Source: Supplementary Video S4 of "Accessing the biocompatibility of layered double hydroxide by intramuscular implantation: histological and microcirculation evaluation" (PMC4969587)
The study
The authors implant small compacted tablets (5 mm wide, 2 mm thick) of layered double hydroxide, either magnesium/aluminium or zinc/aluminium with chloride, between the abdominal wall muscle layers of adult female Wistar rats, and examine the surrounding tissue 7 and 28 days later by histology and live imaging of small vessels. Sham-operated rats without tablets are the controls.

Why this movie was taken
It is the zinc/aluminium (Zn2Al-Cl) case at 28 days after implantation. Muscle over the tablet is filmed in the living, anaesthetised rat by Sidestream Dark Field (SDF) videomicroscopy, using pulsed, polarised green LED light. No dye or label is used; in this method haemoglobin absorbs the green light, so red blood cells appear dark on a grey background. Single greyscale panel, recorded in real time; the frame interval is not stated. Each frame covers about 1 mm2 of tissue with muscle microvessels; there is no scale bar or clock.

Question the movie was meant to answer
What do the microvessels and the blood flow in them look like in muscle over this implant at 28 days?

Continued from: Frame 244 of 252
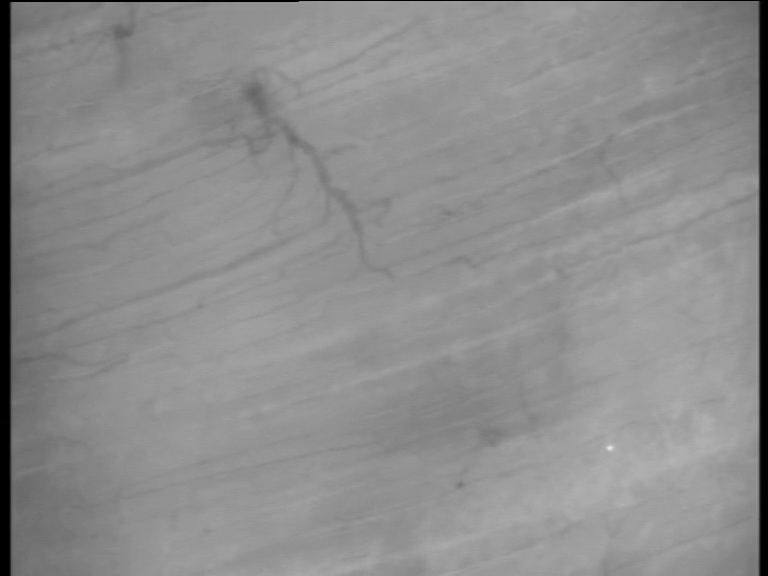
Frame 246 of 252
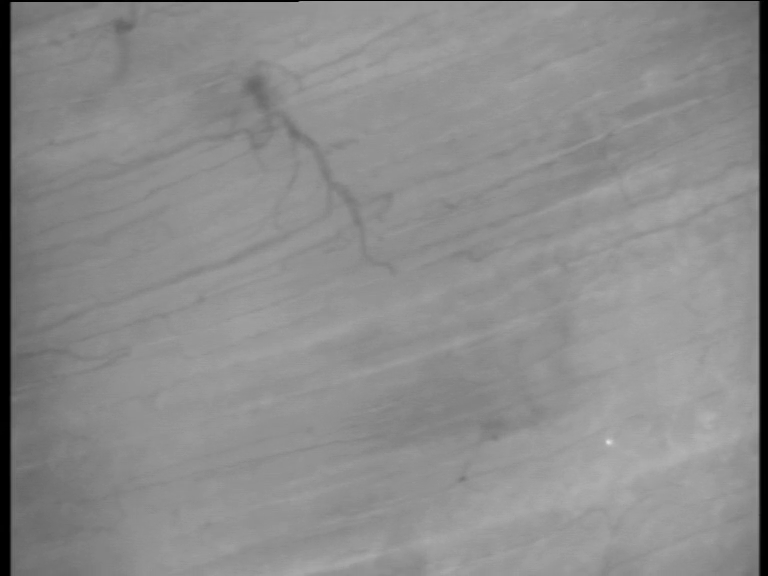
The muscle slides back across its fibres and passes through about the position where it rested before the movement. Over both frame steps the trunk's deep and thin ends and the patch's short vessel travel roughly 9 µm together, if a frame spans 1 mm², with only small differences across the field. This continues the return that began just before, as a relaxing contraction, the end of a breath or a release of probe pressure would produce; the movie cannot separate them.

During the shift, the wavy capillary and the upper arm of the forked capillary soften, while short segments beside the trunk's curved side branch become easier to see. Such mixed changes during movement are probably focal.

The trunk and the long side-branch vessel stay filled without clear narrowing, the outer parallel vessel remains cell-poor, and the patch does not spread.

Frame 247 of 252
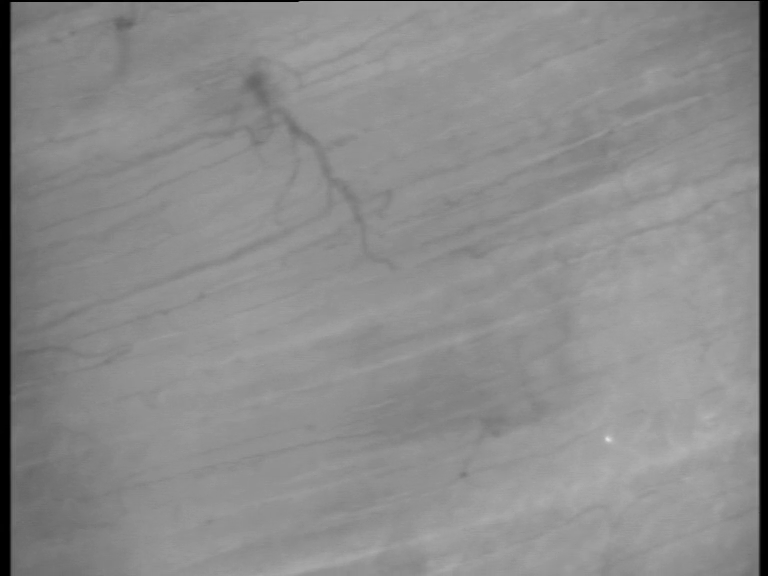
The muscle overshoots its earlier resting position and moves to the opposite side. In this single step the trunk, the long vessels and the short vessel beside the diffuse patch all travel about 5 µm together, if a frame spans 1 mm², so the sheet is again sliding nearly as one piece. Overshoot shows that this is not a simple return to rest; a breath, a relaxing contraction or changing probe pressure remain possible.

During the shift, the short vessel rejoins the patch along its faded middle, and the fine fibre-aligned capillary through its terminal spot becomes easier to trace. A moving focal plane explains this better than refilling within one frame. Both capillary arms meeting at the spot can now be followed, consistent with a confluence there.

The trunk stays filled without clear narrowing, and the patch does not spread.

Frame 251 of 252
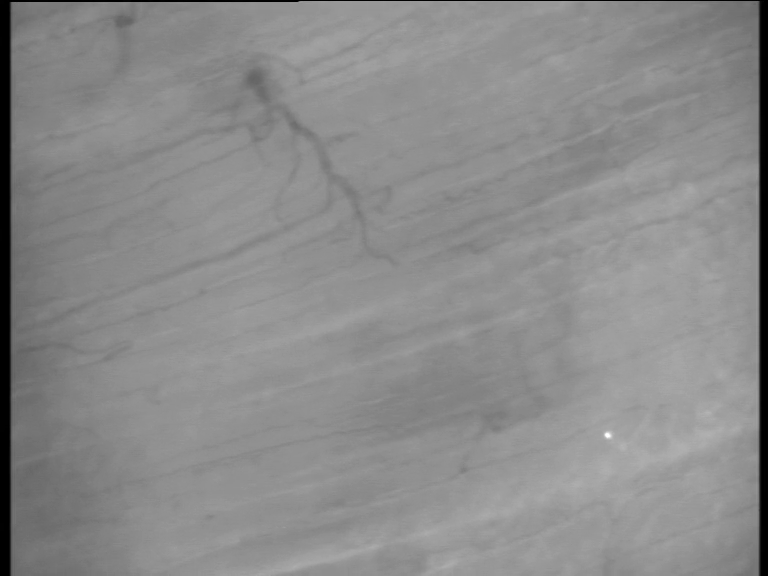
The muscle's slide across its fibres is dying away, with most of the remaining travel, some 6 µm if a frame spans 1 mm², in the first two frame steps. All parts of the sheet slow together, with less than about one percent of stretch across the field, so it settles almost as one piece after a breath, a contraction or a change in probe pressure.

Blood keeps draining as it settles. With the tissue movement accounted for, cells in the long capillary to the upper trunk and sparse cells in the pale outer vessel still advance toward the trunk at about 4 µm per frame, and trunk streaks still run toward the deep end.

The side branch curving from the trunk to its long fibre-aligned vessel becomes better outlined, while the hairpin branch and the patch vessel's terminal spot pale slightly, probably through focus. The trunk keeps its calibre and the patch does not spread. Near the film's end, muscle over this implant thus still holds an orderly, perfused network, with one tributary carrying few red cells.

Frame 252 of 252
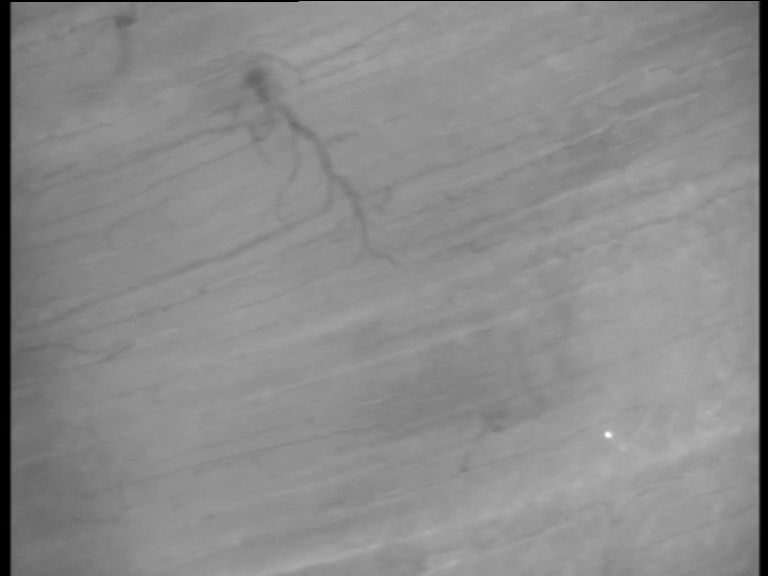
The muscle has almost come to rest: over this last frame step the trunk, the small vessel beyond its deep end and the long fibre-aligned vessels stay essentially in place, about 12 µm to the other side of their first position if a frame spans 1 mm². The slide has settled without visible emptying or narrowing of the trunk, and without a leak.

Over the whole film, muscle above this Zn2Al-Cl tablet keeps a perfused, largely fibre-aligned network at 28 days, without an obvious tangle of new vessels or widespread stasis. Red cells and plasma gaps move from the capillaries into the trunk and along it toward its deep end, so it is a collecting venule. The clearest tracers are the gap that passed around the curved vessel at its thin end and the pale front that ran along the outer parallel vessel. That vessel remains cell-poor to the end, although sparse cells still move through it. True speeds need the frame interval, and whether flow is normal needs comparison with the sham-operated muscle.

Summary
Abdominal wall muscle receives oxygen from red cells that travel from arterioles through fibre-aligned capillaries to venules. Only haemoglobin gives contrast here, so filled vessels are seen but walls and plasma are not. Times are frame numbers, as no interval is stated; distances assume 1 mm² per frame.

Blood drains into the trunk that crosses the fibres. Plasma gaps and red-cell trains move along its feeders toward it, and within it toward its dark, deep end, so it is a collecting venule, about 16 µm wide throughout. One gap passes around the curved vessel at its thin end (frames 65 to 101) and into the trunk. Another crosses the hairpin branch's capillary (frames 83 to 150). From about frame 145 to 224 a pale front runs along the outer of two parallel vessels, which then stays cell-poor to the end. Several feeders slow near frames 100 to 140 and quicken after.

At frame 233 the muscle slides across its fibres, peaks about 22 µm away at 234, partly returns, holds, then overshoots to about 12 µm on the other side by 252. The sheet moves almost as one piece, and drainage continues.

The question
The movie answers largely. Muscle over the Zn2Al-Cl tablet at 28 days holds an orderly, mostly fibre-aligned network that is perfused. There is no obvious tangle of new vessels, spreading leak or widespread stasis.

Speeds vary widely, from about 0.5 µm per frame in a capillary beside the trunk's deep end to about 12 in one beside the diffuse patch; many lie near 2 to 6. If the film ran at 25 frames per second, which is a guess, 4 µm per frame would be 100 µm/s. Red cells in flowing capillaries of resting rat spinotrapezius average about 240 µm/s (PMC8087980). Without the true interval and a matched sham measurement, the movie cannot show whether flow or vessel density is normal.

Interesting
One tributary loses most of its red cells while its neighbour stays dark. Sparse cells still move in it, so red cells were probably diverted at an upstream branch, or an upstream arteriole tightened. I am confident of the front, not of its cause. Filming upstream, with labelled plasma and red cells, would separate these.

Several feeders slow and quicken together, while others do not. Arteriolar vasomotion, breathing or probe pressure could do this. Recording arterial pressure, breathing and probe force alongside would test it.

Small loops beside the trunk's deep end lie where tributaries converge, and the spot beside the diffuse patch is fed from both sides. They could be ordinary venous confluences, remodelled vessels or new growth; flow toward them favours the first, with moderate confidence. Sham muscle at matched stretch, with endothelial and proliferation staining, would decide.

The late slide could be a breath, a twitch or the probe; being nearly uniform, it gives no sign of local stiffness over the tablet. Recording muscle electrical activity and probe force would identify it.

